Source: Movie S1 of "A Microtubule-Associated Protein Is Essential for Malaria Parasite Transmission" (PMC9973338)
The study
The authors examine SPM3, a protein of the microtubules that lie under the parasite surface, in Plasmodium falciparum blood stages and in the mosquito stages of the rodent parasite Plasmodium berghei. They compare P. berghei lacking the gene with unmodified parasites.

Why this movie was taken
It is the wild-type reference for the sporozoite motility assay. Sporozoites were isolated from mosquito salivary glands, activated in RPMI medium with 3% bovine serum albumin, spun onto the bottom of an optical-bottom 96-well plate and filmed on a widefield microscope with a 25× water objective. The movie follows an individual sporozoite. The greyscale frames appear to be transmitted light; no fluorescent marker is mentioned for this movie. Single panel, one frame every 3 s, 100 frames; the printed clock (h:min:s) runs from 00:00:00 to 00:04:57. Scale bar 10 µm.

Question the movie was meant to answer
Does an unmodified sporozoite attach to and move on a flat surface, and if so, what path does it take and how steadily does it move?

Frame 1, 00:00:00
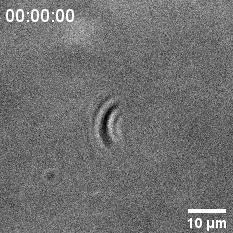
A *Plasmodium berghei* sporozoite, the form a mosquito injects into skin, lies on the well bottom as a single crescent roughly 11 µm from tip to tip. The parallel light and dark bands are diffraction fringes around one thin cell, so they say little about its true width.

From other work, the sporozoite has no cilium and hardly changes shape as it travels. It glides by secreting adhesins such as TRAP at its front end. Actin filaments couple to these adhesins, and myosin A, anchored in the inner membrane complex beneath the plasma membrane, drives them rearward, pushing the cell forward. Subpellicular microtubules run back from the apical pole under that membrane complex and help give the cell its stiff, curved, chiral form; parasites with shorter microtubules are more curved and glide in tighter circles (PMC6669926). Albumin in the medium stimulates secretion and motility. On flat surfaces this curvature usually produces circular gliding, and this unmodified parasite sets the standard for those lacking SPM3.

Now the cell is evenly bent and visible along its whole length in similar focus, so it is probably lying flat, though one frame cannot separate adhesion from resting after the spin. Nor does it show movement or which end is apical. If it glides, its path should roughly follow its own curve.

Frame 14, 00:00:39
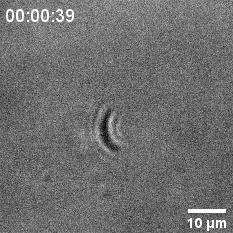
The sporozoite is attached and gliding productively: it completes one lap of a circle about 13 µm across, plus another 20°, in 39 s, so it looks almost unmoved only because it has come back round. It travels counterclockwise as displayed, at about 1.1 µm/s on average. The same tip leads throughout, and since sporozoites are known to glide apical end first (PMC12884444), the lower tip at the start was probably apical.

The cell keeps its bend, with its concave side toward the circle's centre, so the rigid cortex seems to set the path while the motor supplies thrust. Flow would not carry it round a closed track, and pivoting on a single contact would not send the whole body along its own arc. New adhesions must therefore form as older ones let go; in other work, proteolytic shedding of TRAP is needed for this release (PMC3406075).

There is no stall or reversal, but the glide is uneven from the start. Turning averages about 11°/s for the first 21 s and 8°/s after, and it falls to 6–7°/s for a few seconds near 00:12, 00:21 and 00:30, with 13°/s between the first two. Contacts that release late, or briefly weaker thrust, would both give such slow spells.

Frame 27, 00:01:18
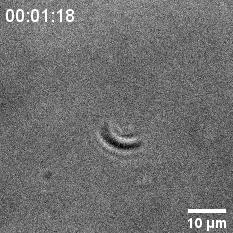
The sporozoite keeps gliding on much the same circular track and in the same direction, with the same tip leading. It covers about 405–410° in 39 s, one full lap plus roughly an eighth of another, so the rotation of about 50° between the two times understates its progress. Mean speed is about 1.2 µm/s.

Turning picks up again to about 11–12°/s for the first 9 s, then runs mostly at 9–12°/s. It drops once to about 7°/s near 01:06 and doubles to 14°/s in the next 3 s, without a stop. The slower second half of the first lap was therefore not progressive fatigue or growing adhesion. Fluctuation in how fast contacts form, are carried rearward and release is more likely; surface contacts are not visible here, so that remains a guess.

The second lap retraces the first to within about 1 µm, and the crescent keeps nearly the same bend. This supports a stiff, microtubule-backed cortex setting the path while actomyosin thrust varies. It also suggests that adhesion turnover remains balanced: too little grip would let the cell drift off its track, and too much would stall it.

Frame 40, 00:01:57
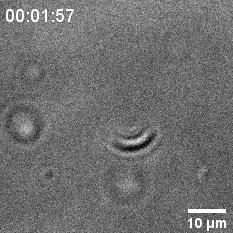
The sporozoite completes a third lap, gliding about 400° counterclockwise in 39 s with the same tip leading. It averages close to 1.2 µm/s on a circle about 13 µm across, so motor output and adhesion turnover show no sign of running down after two minutes.

Turning dips to about 6°/s near 01:21, runs at 11–13°/s for the next 12 s, swings between 7 and 15°/s around 01:40, dips again to about 6°/s near 01:48, then recovers to about 12°/s. The cell crosses the bottom of its circle slowly at first but quickly on its return, so a fixed sticky patch on the plastic is unlikely. Uneven engagement or release of the parasite's own contacts fits better.

Out-of-focus round bodies, possibly salivary gland debris, drift past at around 1 µm/s along fairly straight paths, while the sporozoite holds its circle and bend. That strengthens the case for attached, self-powered gliding, although flow above the surface could be faster than at the well bottom.

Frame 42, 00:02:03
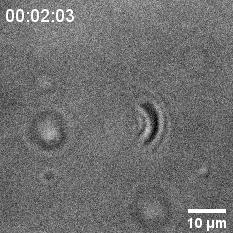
The sporozoite speeds up without leaving its orbit: it glides through roughly 80° counterclockwise in 6 s, about 13°/s, with the same tip leading. That is about 1.5 µm/s, at the upper end of its earlier range. The turn is uneven, with about 47° of it falling in the last 3 s, when both tips advance equally, at nearly 1.8 µm/s. The cell therefore moves as one stiff body. Quicker release of its contacts, letting existing motor force move the body faster, would fit, but more engaged myosin is also possible.

By the end the front looks broader, as it did at this same place on the orbit at 00:18 and 01:30. That recurrence points to contrast that depends on the cell's orientation, so it is no evidence that the apical end lifted or flexed.

The suspended bodies drift sideways and downward in the view while the parasite climbs the side of its circle, so it is not simply carried with them, strengthening the case for self-propulsion.

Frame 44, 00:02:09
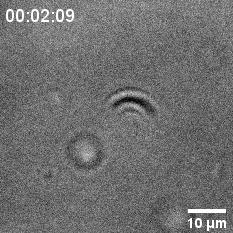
The sporozoite holds its fast glide, turning another 75° or so counterclockwise in 6 s, about 12–13°/s, with the same tip leading. It advances at roughly 1.2–1.6 µm/s, slower in the first 3 s than in the second. A burst lasting over 9 s looks less like a single rear contact snapping free and more like a spell of better-matched myosin thrust and adhesion release, though neither is visible.

The front looks slender again as the cell turns over the top, while the part of the body now on the upper right looks thicker. The thickening thus stays with orientation rather than with the apical end, as expected from contrast rather than from a tilt or flex, and the stiff cell keeps its curve.

The largest suspended body moves at about 2 µm/s, opposite to the parasite as it crosses the top of its circle. One small speck hardly moves, so it may be stuck to the well, or flow at the bottom may be weak; the circling still indicates self-propulsion.

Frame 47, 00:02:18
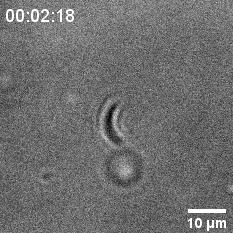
The sporozoite sustains its fast glide, turning about 105° counterclockwise in 9 s with the same tip leading, or roughly 1.2 µm/s. Turning eases to about 9°/s at first, then climbs to about 12 and 14°/s. Together with the last two notes, that is about 255° in 21 s, so "burst" was too brief a label. Thrust and contact release have probably stayed well matched, fluctuating without failing.

The round body reaches the parasite's leading tip by 02:15. In the next 3 s it moves about 5 µm down and across, almost matching the tip's own displacement, while a fainter suspended body does not share the downward step. The parasite may therefore be nudging it, although the body is out of focus and could be passing above. Either way, the sporozoite neither slows nor leaves its circle, and its bend stays nearly constant, consistent with firm adhesion and a stiff cortex.

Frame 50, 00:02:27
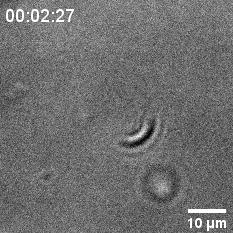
The sporozoite glides on in its fast phase while its circle tightens, turning about 120° counterclockwise in 9 s with the same tip leading, or roughly 1.35 µm/s. Turning holds at about 12–14°/s. Since 01:57 it has completed a full lap in under 30 s, compared with 35–37 s for earlier laps, so this is a sustained faster phase. More engaged myosin or quicker adhesion release could explain it; neither is visible.

The cell now crosses the bottom of its circle about 1 µm inside its path of the previous lap. Its tip-to-tip distance is slightly shorter, about 10 µm, and its circle is nearer 12 µm across than 13. The crescent has therefore probably bent a little more, so the stiff cortex limits the curve without fixing it exactly. Part of the quicker lap comes from this shorter track and part from faster gliding. The cell also crosses the bottom quickly, further weakening the sticky-patch idea.

The round body keeps drifting away after the parasite turns from it, and fainter bodies now share its downward course, so drift explains its movement better than the nudge suggested earlier.

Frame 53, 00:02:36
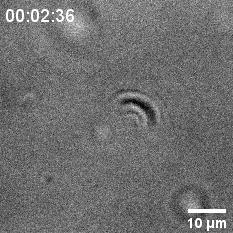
The sporozoite keeps up its faster glide but does not accelerate further. It turns about 105–110° counterclockwise in 9 s with the same tip leading, roughly 1.2 µm/s. Turning runs near 12°/s, then 13, then 10. Over the last 39 s it has covered about 485°, against 400–410° in each of the two preceding 39 s spans, so the roughly 20% gain in turning is real. Because the circle is also smaller, the gain in speed along the track is only about 10–15%. Motor thrust and adhesion turnover have probably settled at a higher rate, though neither is visible.

The crescent keeps the tighter bend it took in the fast phase, and its path lies about 0.5–0.8 µm inside the last lap on the climbing side. Curve and speed have thus changed together, and which leads cannot be told here.

Several suspended bodies now drift down and across at about 1 µm/s, supporting drift over nudging, while a small speck barely moves. The parasite climbs and starts over the top of its circle largely against that direction, further evidence that it propels itself.

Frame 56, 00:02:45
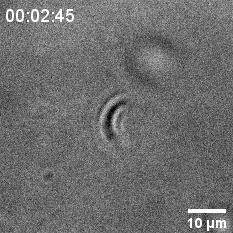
The sporozoite keeps gliding at its higher rate, turning about 105° counterclockwise in 9 s with the same tip leading, at roughly 1.2 µm/s. Turning runs near 11, 13, then 11°/s, differences too small to count as separate phases. A full lap still takes about 30 s, so thrust and adhesion turnover probably remain in the faster balance reached around 02:03. The crescent and the centre of its circle hold steady, consistent with the stiff cortex setting the path.

A faint body inside the orbit drifts rightward and slightly down at about 0.7 µm/s while the parasite travels leftward over the top around it, the best local evidence yet that flow is not carrying it. The large suspended body passes at 2–3 µm/s, and the small speck stays put. These differences would fit slower flow near the well bottom, although height is not measured. The parasite shows no response as the large body passes.

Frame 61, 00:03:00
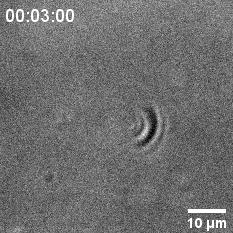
The sporozoite keeps gliding in its faster regime, covering half a circle (about 180° counterclockwise in 15 s) with the same tip leading, at roughly 1.3 µm/s. Turning stays near 11–12°/s down the left side and into the bottom, peaks at about 16°/s as the cell leaves the bottom, then falls to about 9°/s on the climb. Since the average matches the past minute, this looks like a brief imbalance between thrust and contact release, not a new pace; either could cause it.

The final slowing coincides with motion against the downward drift, but the parasite climbed this side at 10–13°/s a lap earlier, so fluid drag is an unlikely brake.

The cell now sits across the orbit from its starting place, about 13 µm away. It crossed the bottom about 1.4 µm higher than on its first lap, while the small speck on the well has not moved. The circle has therefore tightened and its centre has shifted by about 1 µm since the start. The contacts hold the cell on a closed path but probably let that path creep sideways over several laps.

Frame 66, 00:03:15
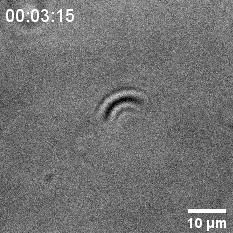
The sporozoite loses more than half its speed as it crosses the top of its circle, then largely recovers without stopping, reversing or leaving its track. It turns about 130° counterclockwise in 15 s, with the same tip leading. Turning falls from 10–11°/s to about 7 and then 4–5°/s between 03:06 and 03:12, the slowest glide so far at 0.5–0.8 µm/s, then returns to about 10°/s. The faster regime was therefore less stable than I suggested at 03:00, and slow spells like those of the first two minutes are back.

Both tips slow and speed up together while the tip-to-tip distance stays between 10 and 11 µm, so the stiff cell transmits the resistance along its whole length. In other work, sporozoites that cannot shed TRAP normally glide slowly and haltingly (PMC3406075). A lingering contact would probably fit this dip, although briefly weaker myosin thrust would look the same. The parasite crossed this stretch at 10–13°/s around 02:39, so a permanent obstacle on the plastic is unlikely. The cell runs about 0.6 µm outside its last lap here, and its circle is slightly wider than in the fast phase, so the curve may relax a little when gliding slows.

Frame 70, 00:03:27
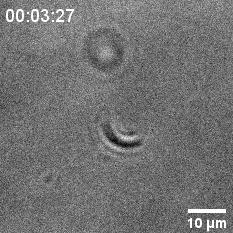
The sporozoite slows a second time and then regains its fast pace, so its gliding is now more intermittent than a minute ago. It turns about 125° counterclockwise in 12 s with the same tip leading, near 1 µm/s overall. Turning drops from about 9–10°/s to 6°/s by 03:21, then doubles to about 13°/s for the next 6 s.

This dip comes on the descending left side, not at the top, and the parasite took that stretch at 11–12°/s a lap earlier. A fixed obstacle is thus unlikely. Nor is it gliding against the flow: a suspended body keeps drifting down and across at roughly 2 µm/s. The repeated slow–fast pattern fits stick-slip, with late-releasing adhesions probably holding the cell until they let go, although fluctuating myosin thrust remains possible. The recovered speed only matches earlier fast gliding, so it need not be stored elastic recoil.

The orbit holds, and any flattening of the bend at the slowest point is too small to measure reliably.

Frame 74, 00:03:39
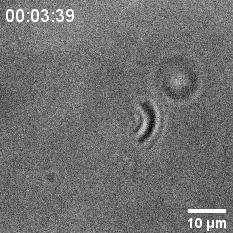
The sporozoite slows for a third time and recovers, so stop-and-go gliding without actual stops is now its pattern. It turns about 110° counterclockwise in 12 s with the same tip leading, about 1 µm/s. Turning runs near 14°/s until 03:30, falls to about 5–6°/s for 6 s, then returns to about 12°/s.

The three dips fall at different places on the orbit, which points to the parasite's own machinery. Some 9–16 µm of travel separates them, around one body length. An adhesion formed at the front and released late at the rear could give such spacing, but three uneven dips do not establish a cycle, and fluctuating thrust remains possible. Drift does not explain the slowing: the suspended body moves fastest while the parasite is still slow.

During this slow spell the cell runs 0.5–1 µm inside its path of the previous lap on the lower right side, so its anchorage may have slipped sideways a little. The front looks blunt on the climbing side, as it does there on other laps, which is contrast tied to orientation rather than a flexing tip.

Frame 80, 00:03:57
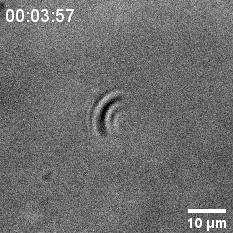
The sporozoite slows a fourth time, then glides steadily again, turning about 160° counterclockwise in 18 s with the same tip leading, near 1 µm/s overall. Turning falls from about 10°/s to 5–6°/s between 03:42 and 03:48, then rises to 9 and on to about 12°/s by the end, with no reversal or full stop.

The four dips are now centred roughly 10–14 s apart, with about a body length of travel between the last two. That modestly favours adhesions made near the front and released late at the rear, though cyclic changes in myosin thrust would look the same. This dip comes just before the top of the circle. The parasite then crosses the stretch where it first slowed at about 11°/s, so a fixed obstacle still fits poorly.

The tip-to-tip distance stays between 10 and 11 µm throughout, so the stiff cell keeps its bend. Its track does not stay put: by the upper left side it runs nearly 1 µm outside the previous lap, while the small speck has not moved. The circle has probably been displaced as contacts slipped during the slow spells.

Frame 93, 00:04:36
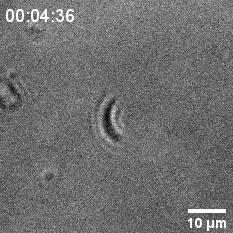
The sporozoite keeps circling but still with slow spells, turning about 390° counterclockwise in 39 s, one lap plus roughly 30°, with the same tip leading and a mean speed of about 1.15 µm/s. Turning sits at 7–8°/s on the left side until 04:03, then wavers between 8 and 11°/s into and past the bottom until 04:18. It reaches 12°/s, drops to 7–8°/s between 04:21 and 04:27, then rebounds to 14°/s and holds 12–13°/s. These dips are milder and more widely spaced than the four before them, which weakens my reading of a regular adhesion cycle. Irregular mismatches between thrust and contact release are more likely.

On returning to the left side, the cell lies more than 1 µm inside its position a lap earlier, while the top of its path now lies about 1 µm farther out, with little change in bend. A stationary speck rules out movement of the whole view, so its contacts have probably slipped sideways, shifting the orbit. The near-closed track still fits a stiff cortex guiding the path, while adhesion sets where the circle is anchored. After more than four minutes, the motor shows no lasting decline.

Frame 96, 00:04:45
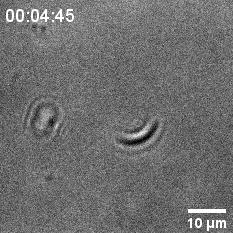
The sporozoite is back at the fast end of its range, turning about 110° counterclockwise in 9 s with the same tip leading, or roughly 1.3–1.4 µm/s. Turning runs near 9°/s, jumps to about 15–16°/s as the cell swings into the bottom of its circle, then holds near 13°/s as the front begins to climb. Both tips speed up nearly equally in the jump, so the whole stiff body moves at once. Quicker contact release would fit, but so would a rise in myosin thrust.

It slowed to about 8°/s after entering this region a lap earlier, so pace again does not depend on place. Suspended material drifts right and down at about 1.3 µm/s, partly along the parasite's direction here, but the cell keeps its speed as it turns upward while a nearby speck stays put, so drift is not driving it.

The crescent keeps its bend, but its orbit is still creeping: it crosses the bottom about 1 µm inside its path of the last lap. A spell of fast gliding therefore does not depend on the circle staying anchored in one place.

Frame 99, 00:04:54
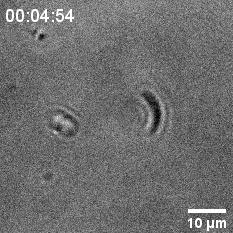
The sporozoite slows sharply, then regains its speed without stopping, so the fast glide at 04:45 was brief. It turns about 75° counterclockwise in 9 s with the same tip leading, roughly 1 µm/s overall. Turning drops to about 6°/s, then climbs to about 9 and 11°/s, with both tips slowing and recovering together, from 0.7 to about 1.3 µm/s. This resembles the dips after 03:06 and shows that intermittent gliding persists near five minutes. A contact that lets go late would probably produce it, but a temporary loss of myosin thrust would look the same. A suspended body lurches rightward while the parasite's front swings up and left, so drift does not explain the recovery.

The front looks broad again on the climbing side, as on earlier laps, which is a contrast effect tied to orientation and not a change in the cell. The crescent keeps its bend and circular course, consistent with the stiff cortex guiding it as speed fluctuates.

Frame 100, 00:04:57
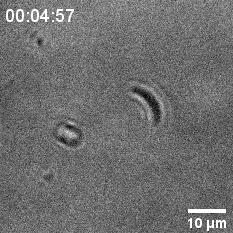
The sporozoite is still gliding as the movie ends, turning about another 20° counterclockwise in 3 s with the same tip leading. Both tips advance about 3 µm, close to its usual pace, so it has eased from the last rebound without stalling. A suspended body drifts down and right while the parasite moves up and left, again indicating self-propulsion.

Over 297 s this unmodified parasite completes about 8.6 laps in one direction, averaging about 10°/s and 1.2 µm/s, with no reversal or clear stop. Its speed fluctuates from roughly 0.5 to 1.8 µm/s. Its curve changes little, with a circle about 13–14 µm across on most laps and nearer 12 µm in the fast phase, but the centre of the orbit creeps by about 2 µm. This fits a stiff cortex guiding a path powered by actomyosin, with uneven adhesion release or thrust probably causing the slowing, and slight slippage of contacts moving the circle. One wild-type cell cannot show what SPM3 contributes; that requires comparison with the mutant.

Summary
The *P. berghei* sporozoite glides on the well bottom as a self-powered, nearly rigid crescent. From other work, myosin A drives actin-coupled adhesins such as TRAP rearward, while the subpellicular microtubules stiffen the curved cortex; none of these is visible here.

From 00:00 to 04:57 it completes about 8.6 counterclockwise laps (as displayed), with the same tip leading. The circle is about 13 µm across, ranging from nearly 12 to 14 µm between laps, and mean speed is about 1.2 µm/s.

Laps take 35–37 s until about 01:45, near 30 s until about 03:00, then 36–38 s again. The fast laps are also the tightest, so speed along the track rises by only about 10–15%. Brief slow spells, mostly 6–7°/s, occur in the first two minutes and vanish in the fast phase. Four deeper ones (about 4.5–6°/s) follow between 03:06 and 03:48, with others near 04:00, 04:24 and 04:45. Late contact release or weaker thrust could cause them. The body keeps close to the same bend, consistent with the cortex setting the path. Suspended bodies drift along different courses, so flow does not drive the parasite.

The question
Yes: this unmodified sporozoite attaches and glides in near-closed circles that follow its own curve. Contact itself is not imaged, but attachment is strongly implied, because the cell keeps circling while suspended bodies drift by.

The frames at 00:00, 02:09 and 04:57 show the crescent on different parts of the circle, concave side inward; the intervening 3 s steps show direction and continuity. Motion is persistent but not uniform, at about 4.5–16°/s, without reversal or a resolved stop.

The movie answers the question clearly for this cell. It is only partial as a wild-type reference: one parasite gives no population range. In the paper's two SPM3-lacking examples the cell changes apparent shape, goes in and out of focus and wanders without repeating a circle, so the contrast is marked, but these too are single cells.

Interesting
1. *Clustered slowing.* The dips between 03:06 and 03:48 fall at different orbital positions, suggesting an internal cause such as late adhesion release or fluctuating thrust. I am confident they occurred, but not of their cause, and over the whole movie the dips show no regular period. Faster imaging with traction or interference-reflection microscopy, plus low-dose actin drugs, could separate these.

2. *A creeping orbit.* The circle's centre shifts by about 2 µm over the movie while a speck on the well stays put; the left side of the path moves out by more than 1 µm at 04:00 and back by 04:36. Contacts probably slip sideways slightly. I am fairly confident of the shift, not of its cause. Tracking the fitted centre on surfaces of different adhesiveness would test this.

3. *A tighter curve in the fast phase.* Around 02:20–02:50 the circle shrinks by about 10% and the tip-to-tip distance shortens slightly. The cortex may flex a little with load, or with how many contacts are engaged. Confidence is moderate; many cells would be needed.

4. *Fixed handedness.* All laps run one way. This agrees with the mainly counterclockwise gliding known in sporozoites; parasites with fewer microtubules go clockwise more often (PMC6669926). Scoring many wild-type and SPM3-lacking cells, with image orientation calibrated, could test whether SPM3 contributes.

